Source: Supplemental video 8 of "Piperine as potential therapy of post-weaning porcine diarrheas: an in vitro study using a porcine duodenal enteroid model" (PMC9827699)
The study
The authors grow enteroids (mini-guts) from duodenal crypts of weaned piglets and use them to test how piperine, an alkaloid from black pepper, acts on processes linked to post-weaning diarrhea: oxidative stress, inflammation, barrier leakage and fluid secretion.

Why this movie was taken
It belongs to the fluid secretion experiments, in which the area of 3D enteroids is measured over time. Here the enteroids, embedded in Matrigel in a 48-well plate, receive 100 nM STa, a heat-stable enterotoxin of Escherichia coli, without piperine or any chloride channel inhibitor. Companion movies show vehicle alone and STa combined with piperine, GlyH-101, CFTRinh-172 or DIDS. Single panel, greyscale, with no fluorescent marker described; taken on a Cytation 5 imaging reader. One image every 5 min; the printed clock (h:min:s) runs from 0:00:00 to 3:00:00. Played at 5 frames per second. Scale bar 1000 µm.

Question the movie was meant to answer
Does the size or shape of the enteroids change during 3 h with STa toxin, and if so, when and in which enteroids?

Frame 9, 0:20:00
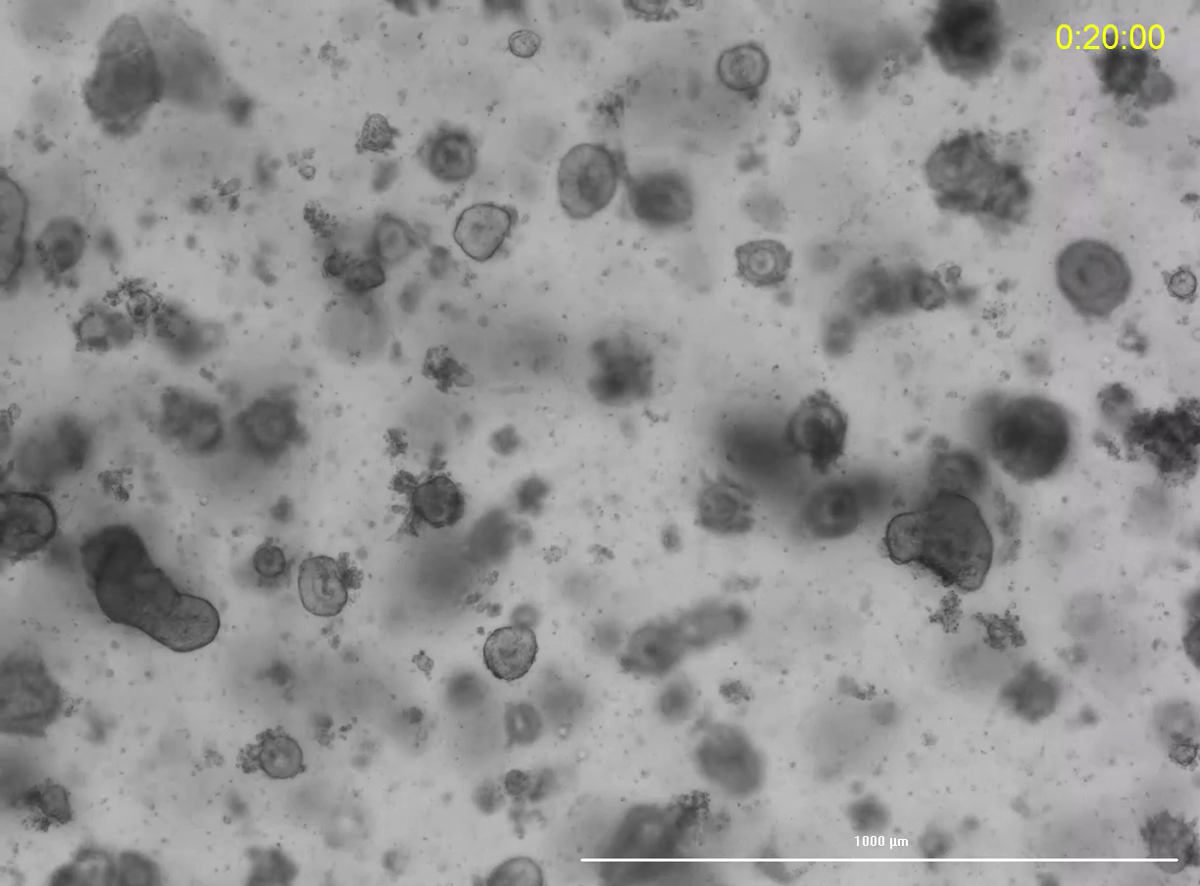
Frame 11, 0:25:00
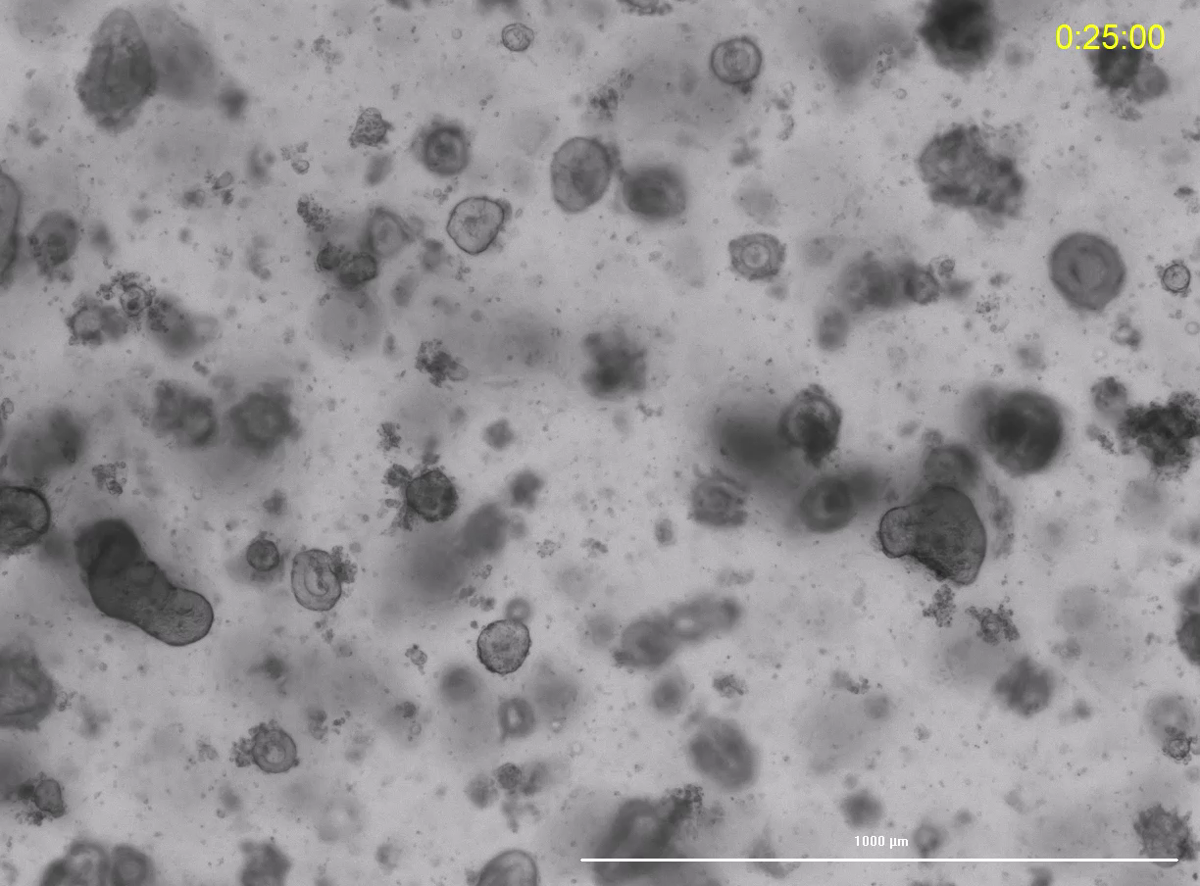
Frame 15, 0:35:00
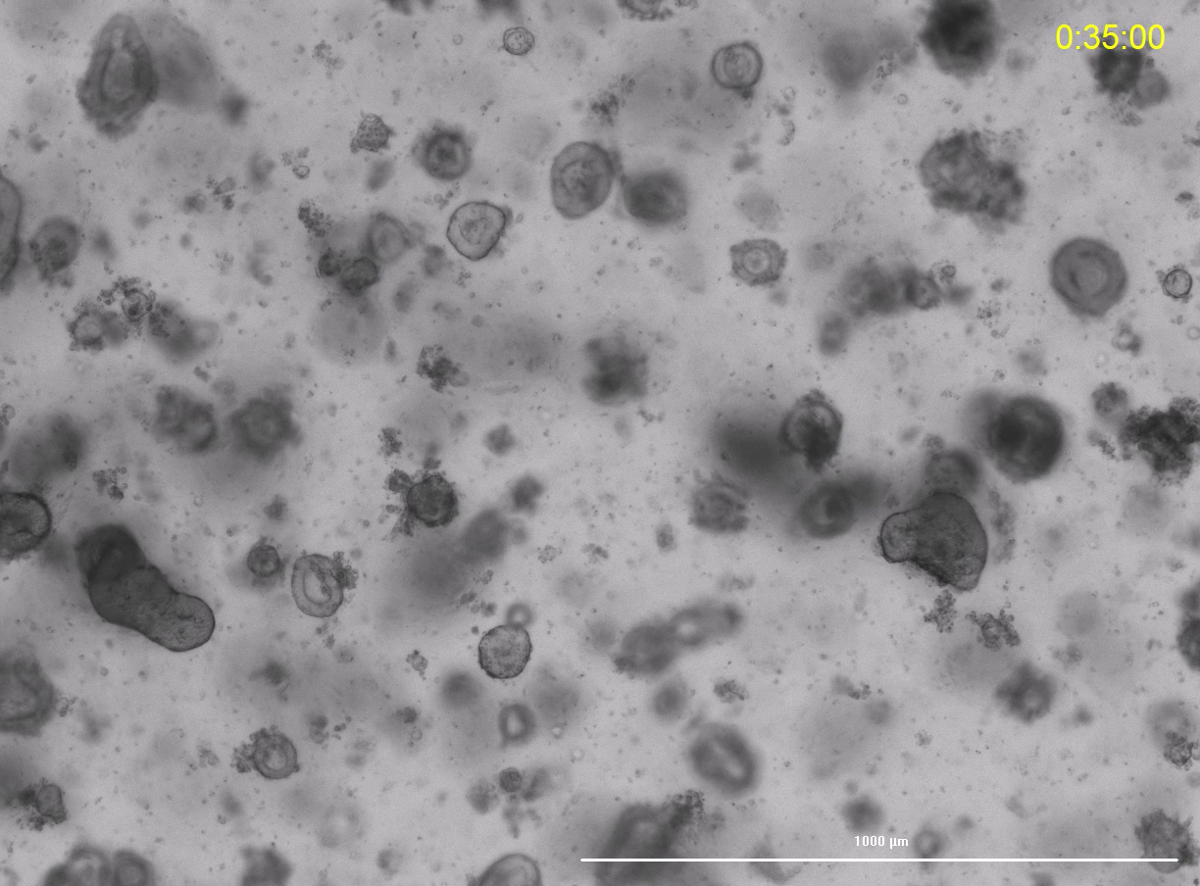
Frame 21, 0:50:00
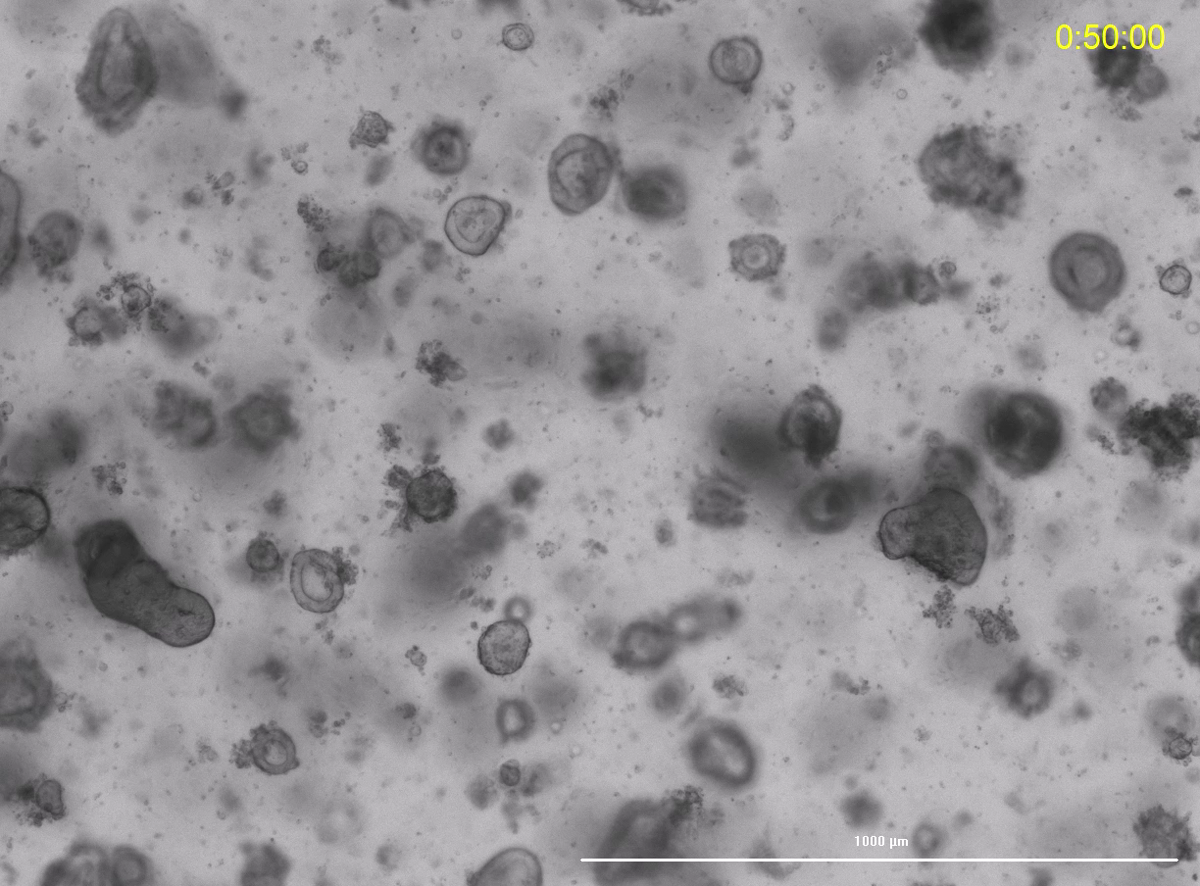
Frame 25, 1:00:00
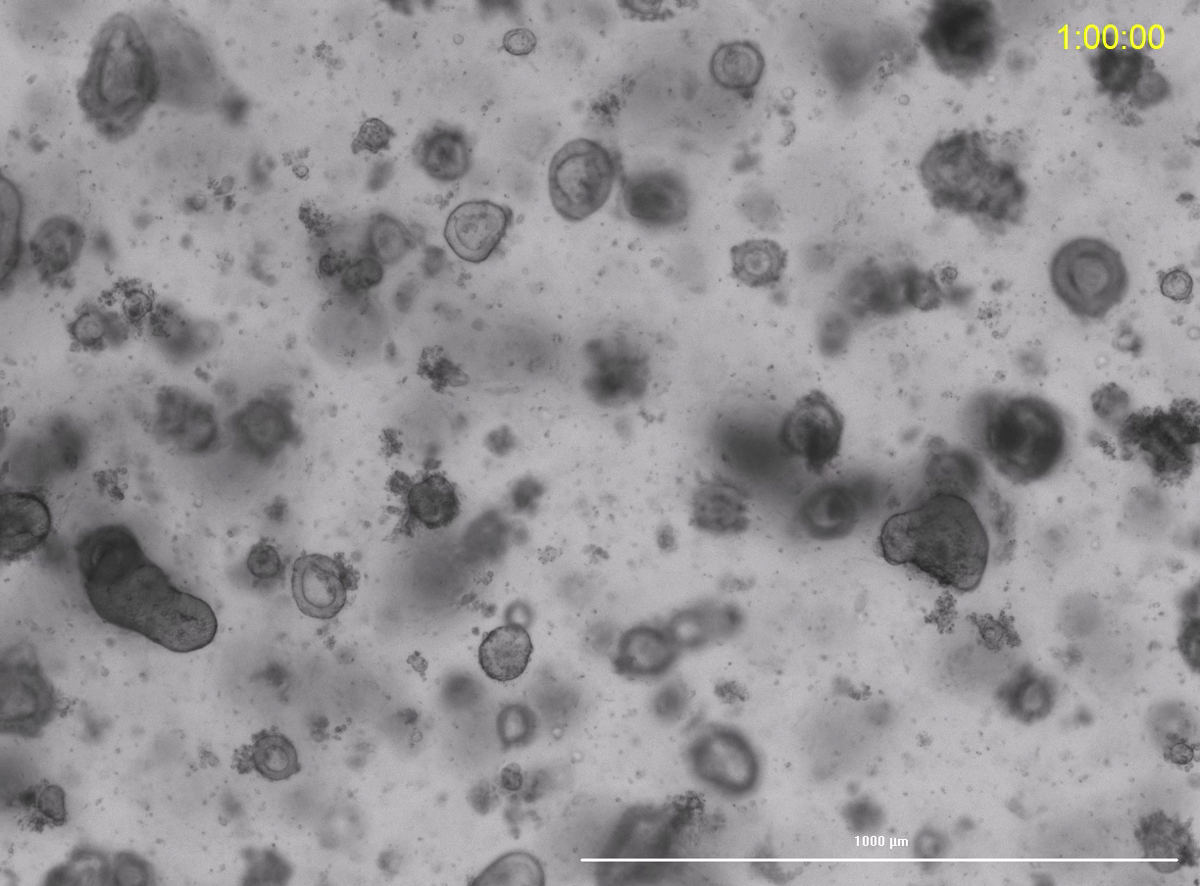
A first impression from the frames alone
A filling lumen becomes triangular and keeps its corners while the outer wall stays round and barely widens. Seen: the dark centre opens at about 20-25 min as an oval to comma-shaped cavity. It enlarges through the first hour, then becomes clearly triangular by about 1:20-1:40 and stays so to 3:00. Its long side is about 75 µm, while the outer diameter rises only from about 124 to 133 µm. Established: pressure in a uniform shell should round the cavity. Inference: the epithelium may fill mainly by unfolding or cell shortening at low pressure. Fixed corners could be stiffer or taller patches such as crypt-like domains, sites of apical tension, or junctions that vent fluid. The cavity becomes more angular with time, so this is more than a leftover starting shape.

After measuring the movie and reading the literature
Barely inflated mini-gut keeps a three-cornered cavity
One thick-walled pig mini-gut treated with STa opens a small cavity with a three-sided outline that does not round up in 3 hours; cornered shapes also occur in other treatments, and six of seven that filled further became at least partly rounder, so weak filling of a thick wall is the likeliest, but unproven, reason.

What is untested comes first. Pressure, stiffness, cell types and 3D shape were not measured, so every cause below is inferred.

The finding concerns one thick-walled enteroid, about 130 µm across, in a well given STa. Its dark centre turns bright between 15 and 25 min (centre-to-wall ratio 0.81 to 1.07) while its outer edge stays about equally sharp. The cavity shows a lower tip and straight left and lower-right sides and stays three-cornered to 3 h. The outer diameter rises from about 127 to 137 µm. The basic sight is confirmed.

The claim that it becomes steadily more angular is not. A triangle score is flat or fluctuating at two thresholds and rises at the strictest. The three-fold term of a thresholded contour is higher after 140 min, but a trace of the apical line shows no trend, and that trace is a weak detector of corners. Tip and flat side are already visible at 25-35 min. A late increase is possible but method-dependent.

The small outer change is not a puzzle. As spheres, the cavity is about 9-12% of the volume and the outer growth about 24%; no unfolding or cell shortening is required, although depth is unknown and the excess is unexplained. The outer contour is itself bulged below and flattened at lower right, nearly along the lumen's axis.

Cornered shapes also occur with forskolin and with STa plus CFTRinh-172. Of seven other hand-picked enteroids that began cornered and filled, two rounded clearly, four partly, and one kept its point despite filling. Only one has a measured series, of its outer edge. One more became angular again on partial deflation. Vehicle enteroids inspected opened no new lumen, and three other STa movies were not opened. In these few enteroids, corners go mostly with weak filling and a thick wall, and are not special to STa. An oblique section and stiffer corners remain open.

The source paper measures areas; Fig. 7 shows this very field at 3 h, and the passages read say nothing of lumen shape. The nearest known result is in MDCK spheroids, whose irregular small lumens become rounder with size; low-pressure pancreatic organoids have non-spherical lumens, and porcine enteroid walls thin during swelling. What remains new is one further example. I judge it real but ordinary, at about 60% for the under-filling explanation.

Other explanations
(a) Oblique section, fold or overlying cells making straight dark edges: about 20% as main cause. For: widefield, blurred band, threshold-dependent tail. Against: stable over 2 h, steady edge width, similar shapes in other enteroids. A z-stack is needed; none exists here. (b) Stiffer crypt-like corners or raised apical tension: about 12%. For: fixed axis, and 1 of 7 enteroids keeping its point despite filling. Against: 6 of 7 rounded at least partly. No marker; Fig. 1 gives only bulk LGR5 and lysozyme falling by day 7. (c) Corner junctions venting fluid: about 3%; not testable here, nothing seen in its favour. (d) Compression or focus artefact for the persistent shape: about 5%; it does limit what is known before 25 min. (e) Cell shortening or unfolding at a fixed outer wall: may occur, but the sphere estimate does not require it.

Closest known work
Nearest: PMC8460836 (opened, passages): MDCK spheroids have irregular small and intermediate lumens that become more spherical with size; shape follows the balance of pressure and preferred apical area. Same: irregular when small, rounder when larger. Differs: kidney line, de novo lumens, confocal; raising or lowering secretion there did not significantly define lumen shape stability, which weakens a pure pressure account. PMC12807866 (opened, passages): pancreatic organoids; low pressure gives complex lumens, and forskolin enlarges lumens without making them spherical. Differs: branched, proliferating, over days. PMC8235647 (opened, passages): porcine enteroids swell with guanylin and an enterotoxin mixture; the wall thins and some burst. Differs: no lumen shape in the passages read. PMC11999871 (opened, passages): lumen volume, thickness and crypt tension jointly set intestinal organoid shape; budded crypts can resist inflation, which supports the stiff-corner rival. Left as new: only one more example, in a pig duodenal enteroid under STa.

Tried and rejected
First apical-line trace used a wrong seed for this enteroid; discarded and redone. The forskolin trace caught the outer wall in several frames and the STa neighbour's trace wandered, so neither gives a lumen series; their rounding is by eye only. The CFTRinh-172 trace is of the outer edge. Thresholded contours include a tail toward the lower bulge (circularity 0.83 without, about 0.58 with), so three thresholds with opening were used, though the tail still enters some. The apical trace is a weak corner detector: it gives the visibly three-sided target circularity 0.92-0.98, as high as rounder enteroids, so its flat trend is weak evidence. Steady angularization was not upheld because results depend on threshold.

